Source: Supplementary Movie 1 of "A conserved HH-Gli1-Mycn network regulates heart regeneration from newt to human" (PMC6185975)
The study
The authors use newts, mice and human stem-cell-derived heart muscle cells to test what hedgehog (HH) signalling does in cardiomyocyte proliferation and in the heart after injury. In culture they turn the pathway on with the small-molecule agonist SAG and compare with the solvent DMSO.

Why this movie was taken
It is the DMSO (vehicle control) half of a pair of time-lapse films; the other film shows SAG-treated cells. Cardiomyocytes were isolated from postnatal day 7 (P7) αMHC-mCherry transgenic mice, plated on a fibronectin-coated glass-bottom dish, left about 2 h to attach, then changed to medium with DMSO and imaged live in an environmental chamber. Red is mCherry driven by the cardiomyocyte-specific αMHC promoter; it marks cell type and is not a cell-cycle reporter. Red is overlaid on a grey image that appears to be transmitted light, in which cells without visible red also appear. Single panel, labelled "αMHC-mCherry CMs with DMSO". No clock or scale bar is visible in the frames supplied, and the frame interval is not stated in the text available.

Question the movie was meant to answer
How do mCherry-positive P7 cardiomyocytes behave over time without the agonist, and do any of them divide?

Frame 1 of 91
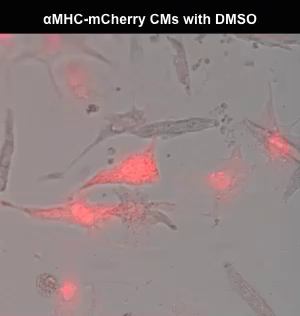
These are heart muscle cells from week-old mice, caught as they leave the cell cycle. Around birth, mouse cardiomyocytes still divide. In the first postnatal week many replicate DNA and split their nuclei without cytokinesis, becoming binucleate, and division then becomes rare as the sarcomeres mature. Hedgehog ligands normally relieve Patched's inhibition of Smoothened, activating Gli transcription factors. SAG activates Smoothened directly, whereas the DMSO here leaves the pathway at its basal level, so this film tests how often these cells divide unaided.

The mCherry-positive cardiomyocytes are attached and in interphase-like shapes: the central one is broad with tapering processes, and the one beneath it is stretched out along a long, thin extension. Such spreading on fibronectin suggests they have been adhering for some time. Their signal is strongest in the cell body, probably where the cell is thickest, and it does not resolve how many nuclei each holds. Slender rod-like cells show little or no mCherry; they may be weakly expressing myocytes that kept their in vivo shape, while other unlabelled cells could be fibroblasts. One granular, round cell beside a labelled cell could be poorly attached, dying or mitotic. No labelled cell shows clear mitotic rounding or a cleavage furrow.

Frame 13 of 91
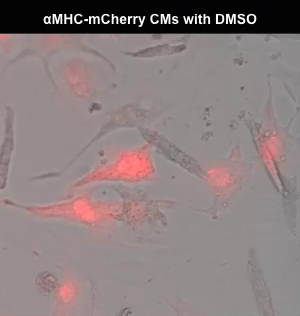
The labelled cardiomyocytes hold their anchored, interphase shapes, while the slender rods around them move. The mCherry-positive cells keep their broad bodies and tapering processes, with no rounding or furrow, so none has divided. Beside the lower myocyte, a spiky, weakly labelled cell curls up its dark process and draws it in to a stub, probably by actomyosin retraction.

The rod above the central myocyte swings about the end near its unlabelled neighbour until its free tip reaches the labelled cell beyond. It stays nearly straight, and another rod higher up drifts and turns repeatedly. Such rigid movement suggests loosely held cells carried by medium currents or tugged by contacts, rather than crawling, which needs protrusions and adhesion turnover. The picture changes only every third frame and the interval is unknown, so each jump may hide a slow swing. Straightness also fits cardiomyocytes stiffened by packed myofibrils, though their viability is uncertain. The central myocyte's process touches the pivoting rod, where faint mCherry appears, probably from overlap; a junction cannot be inferred.

A rod also shifts across the labelled cell at the right, so its altered signal need not mean altered expression. The granular round cell is unchanged, making mitosis less likely.

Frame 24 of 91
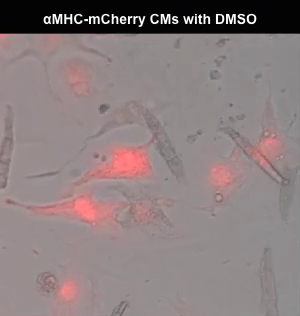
The attached cardiomyocytes are remodelling their edges and contacts without dividing. The central myocyte's process draws out into a thinner, curved strand that keeps meeting the rod as the rod shifts, so this is probably an adhesive contact rather than simple overlap, though whether the strand binds the rod or the dish beneath it is unclear. The unlabelled neighbour meanwhile narrows its spread edge and draws up against the rod's upper end. Actomyosin tension in either cell could tug the rod.

The rod's lower tip then swings away from the labelled cell it had reached, so that contact was temporary; the swing falls between two successive distinct images and its speed is unknown. The upper rod turns and leaves the field, and the rod across the right-hand myocyte pivots about its lower end, supporting weak anchorage.

A round, refractile body appears on the labelled cell the central rod had reached, before the rod's tip swings away, and is still there at the end of the interval; it could be a vacuole, a bleb or captured debris. No labelled cell rounds up or forms a furrow.

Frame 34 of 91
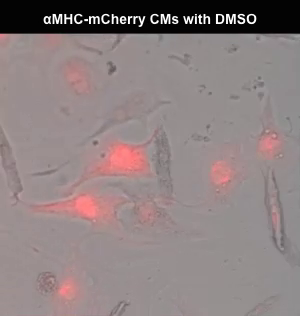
The cardiomyocytes keep exchanging contacts without dividing: none rounds up fully or forms a furrow. The unlabelled neighbour lets go of the central rod and extends a short process past it, and its opposite, trailing strand thins until it no longer visibly reaches its dark distal segment. The rod then swings upright with its upper end at the central myocyte's process. That supports adhesion between these two, though a mature junction remains unproven.

The lower myocyte's long process shortens slightly and meets the left-hand rod, which pivots about that contact, as a loose cell tethered at one end would.

The right-hand rod moves off the labelled myocyte and still carries mCherry along its length, so the signal is probably its own, making it a cardiomyocyte that kept its rod shape. A paler rod stays against its lower end. A large round unlabelled cell appears beside another rod near the right edge, shifts along the lower field and is out of view at the end; it drifts in already round, so it is not a cell here rounding for mitosis. The refractile body on the neighbouring myocyte vanishes early, favouring loose debris or a shed bleb over a stable vacuole. That myocyte also loses its lower tail, probably by edge retraction.

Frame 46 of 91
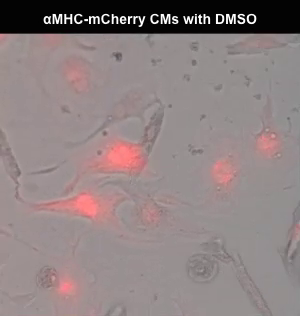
The central rod breaks its contact with the central myocyte's process, so any adhesion there was weak and no stable junction had formed. The rod swings across until its tip meets the labelled cell to the right, then stands free. The process keeps its curved shape alone, so it is probably anchored to the dish, which weakens my earlier reading that rod and myocyte were adhering.

The rod then drifts back, ending between the unlabelled neighbour's process and the central myocyte's body. Its lower part overlaps the myocyte's edge, and the fine lines that now show at the myocyte's lower corner continue the rod's axis, so they are probably the rod's frayed end rather than new protrusions. The lower myocyte's tether to the left-hand rod lasts longer, drawing out as a thin strand as the rod shifts away. Below it, another labelled cell's fine processes become clear, one reaching up toward the lower myocyte, probably by slow extension.

The round unlabelled cell is back in view beside a rod, so it is drifting rather than rounding for mitosis here. A weakly mCherry-positive rod also enters at the upper edge, supporting rod-shaped cells as myocytes. Attached labelled cells remain undivided.

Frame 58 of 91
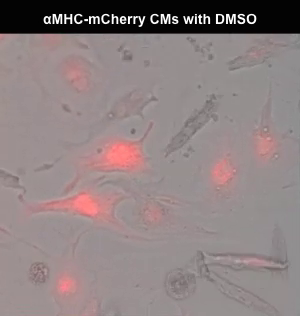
The loosely held rods keep changing partners while the spread cardiomyocytes stay anchored and undivided. The central rod first stays between the unlabelled neighbour and the central myocyte, then comes free and drifts away with nearby particles, as fluid flow would carry it. Its departure uncovers a straight, mCherry-positive process on the myocyte. This is probably the same process that had stood alone in a curve before the rod returned, now straightened, perhaps by a brief pull from the rod; the contact was not stable. The neighbour's process shortens to a small spike, probably by actomyosin retraction once its attachment was lost.

The lower myocyte's tether thins to a gap beside a small bead at the left-hand rod's tip, so it has probably broken.

The right-hand, mCherry-positive rod, which had moved to the edge of the field, swings back and meets another rod near its end, while the paler rod remains at its far end. Because it is the rod already judged to carry its own signal, it adds no new evidence that other rods are myocytes. This is aggregation, not division. The granular round cell drifts off its labelled neighbour, favouring a loose or dying cell over mitosis. No labelled cell forms a furrow.

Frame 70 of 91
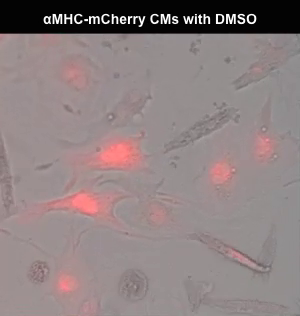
The anchored cardiomyocytes redistribute their edges between retraction and spreading, still without dividing. The central myocyte's process bends, develops a swollen tip and shortens to a small nub beside the cell body. This is probably actomyosin retraction after its distal adhesion failed, with membrane and cytoplasm collecting in the tip. By contrast, the lower myocyte's long process ends in a broader, fainter sheet, suggesting that it is flattening onto fibronectin.

The rod pair I called an aggregate comes apart, so that was only a loose contact. The strongly mCherry-positive rod then pivots about its far end, which still meets the paler rod that has been there since early in the film, until its freed tip meets the spread myocyte's faint tail; whether they adhere is unclear. The round unlabelled cell soon separates from the other rod and drifts away without cleaving. The left-hand rod also swings upright, its lower end near the lower myocyte's process. No labelled cell shows mitotic rounding or a furrow.

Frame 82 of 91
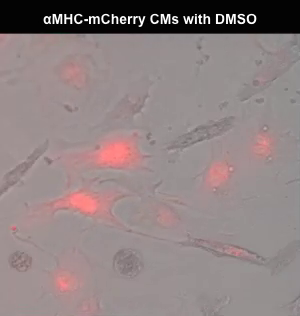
The cardiomyocytes lose several of their thin links while their cell bodies stay anchored and undivided. Below the lower myocyte, another labelled cell had one fine process reaching up to it and a second running past the edge of the field. Late in the interval the first nearly disappears and the second ends in a strongly mCherry-positive bead. The bead is probably a retraction bulb, with cytoplasm collecting after the distal adhesion failed, though a shed fragment stuck at the tip is possible.

In the same step between images, the left-hand rod, joined to the lower myocyte's process by a short foot, comes free and swings toward the central myocyte. Medium flow could have pulled on both, but each step covers an unknown time, so a shared cause cannot be inferred. The right-hand myocyte also withdraws its upper tail.

By contrast, the mCherry-positive rod keeps touching the faint tail as it shifts, so weak adhesion there is plausible. The round unlabelled cells drift without cleaving, and no labelled cell rounds up or furrows.

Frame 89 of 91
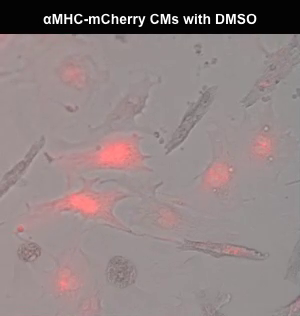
The rods still lack firm hold, while the spread cardiomyocytes keep remodelling their edges without dividing. The labelled cell between the central and right-hand myocytes shows a faint upper tail with a broad end, while the right-hand myocyte does not clearly regain the tail it withdrew. The lower myocyte puts out short spikes toward the central one, probably by actin-driven protrusion. These changes share one step with a swing of the upper rod about its lower end and shifts of both round cells, so their order is unknown.

The mCherry-positive rod loses the paler rod that had stayed at its far end for most of the film, but keeps touching the lower myocyte's faint tail, strengthening the case for adhesion there. The bead persists, and the smaller round cell comes to lie against its strand. A line still appears to run on beyond the round cell to the labelled cell below, so a retraction bulb remains likelier than a free fragment. That labelled cell's mCherry now looks lobed, with pale round areas in it; these could be nuclei or vacuoles, and its body has not cleaved. Another labelled cell enters at the lower right edge; no labelled cell shows mitotic rounding or a furrow.

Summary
Week-old mouse cardiomyocytes are leaving the cell cycle, and DMSO leaves hedgehog signalling at its basal level. The 91 frames hold only about 30 different images, each repeated three times (interval unknown), so speed and simultaneity cannot be judged. Two populations behaved differently. Spread mCherry-positive cells stayed anchored, probably by integrin adhesions to fibronectin, and remodelled their edges. The central myocyte's process touched a rod early, lost it by 37, lay beside it again at 43–54, and shrank to a nub by 70. The lower myocyte's tether to the left-hand rod thinned and probably broke by 58, and its long process flattened by 70. A weakly labelled cell beside it drew in its dark process by 14 and became broad and flat by 89.

Rod-shaped cells pivoted and drifted, as loosely held, stiff bodies would in moving medium. Some carried their own mCherry, so at least those are probably myocytes. Most contacts failed, but one labelled rod kept a paler rod at its far end for most of the film, until about 84, and touched the lower myocyte's tail from about 70 to the end.

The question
Without agonist, the labelled cardiomyocytes spread, extend and retract processes, and exchange contacts; I saw none divide. Through frame 91 the main labelled cells keep interphase-like bodies, without mitotic rounding, a furrow or paired daughters. In other work, completed division of newborn mouse cardiomyocytes included rounding, whereas binucleation could occur without a change of shape (PMC4558647). The labelled body emerging below the lower-left myocyte by frame 70 was already faintly present at the bottom edge at 46, and most labelled bodies shift slightly upward together, so it more likely came into view than arose by division. The unlabelled round cells drifted without cleaving.

The movie answers partly: clearly for these few cells, but it cannot give a division rate or exclude DNA replication or binucleation. In the companion SAG film, one labelled spindle-shaped cell has two bright bodies by frame 37 that lie apart by 85, without obvious rounding. Nothing here separates like that, but one event against none in single fields is too little to establish a SAG effect.

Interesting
First, rods differ in mCherry: the central one shows little of its own, while the lower-right one is bright (frame 89). Dim rods could express the transgene weakly or be dying cells that leaked protein. I am unsure; a viability dye during imaging, then troponin staining, would separate these.

Second, the lower-right rod stays with a paler rod for most of the film and then at the lower myocyte's tail (frames 70–91), while most other rod contacts fail. The rod pair could be two myocytes never separated during isolation, and the tail contact an early new junction. Confidence is low to moderate, since debris or matrix could also hold them. N-cadherin and connexin-43 staining, plus calcium imaging for coupled transients, would test it.

Third, the weakly labelled cell beside the lower myocyte flattens from frame 1 to 89. The spreading is fairly certain; its cause is a guess. Cultured rodent myocytes can flatten and lose striations within days (PMC2933247), but simple adhesion or a fibroblast overlapping a myocyte would look similar. Live α-actinin imaging with a cell-cycle reporter could tell, and show whether spreading precedes cell-cycle entry.

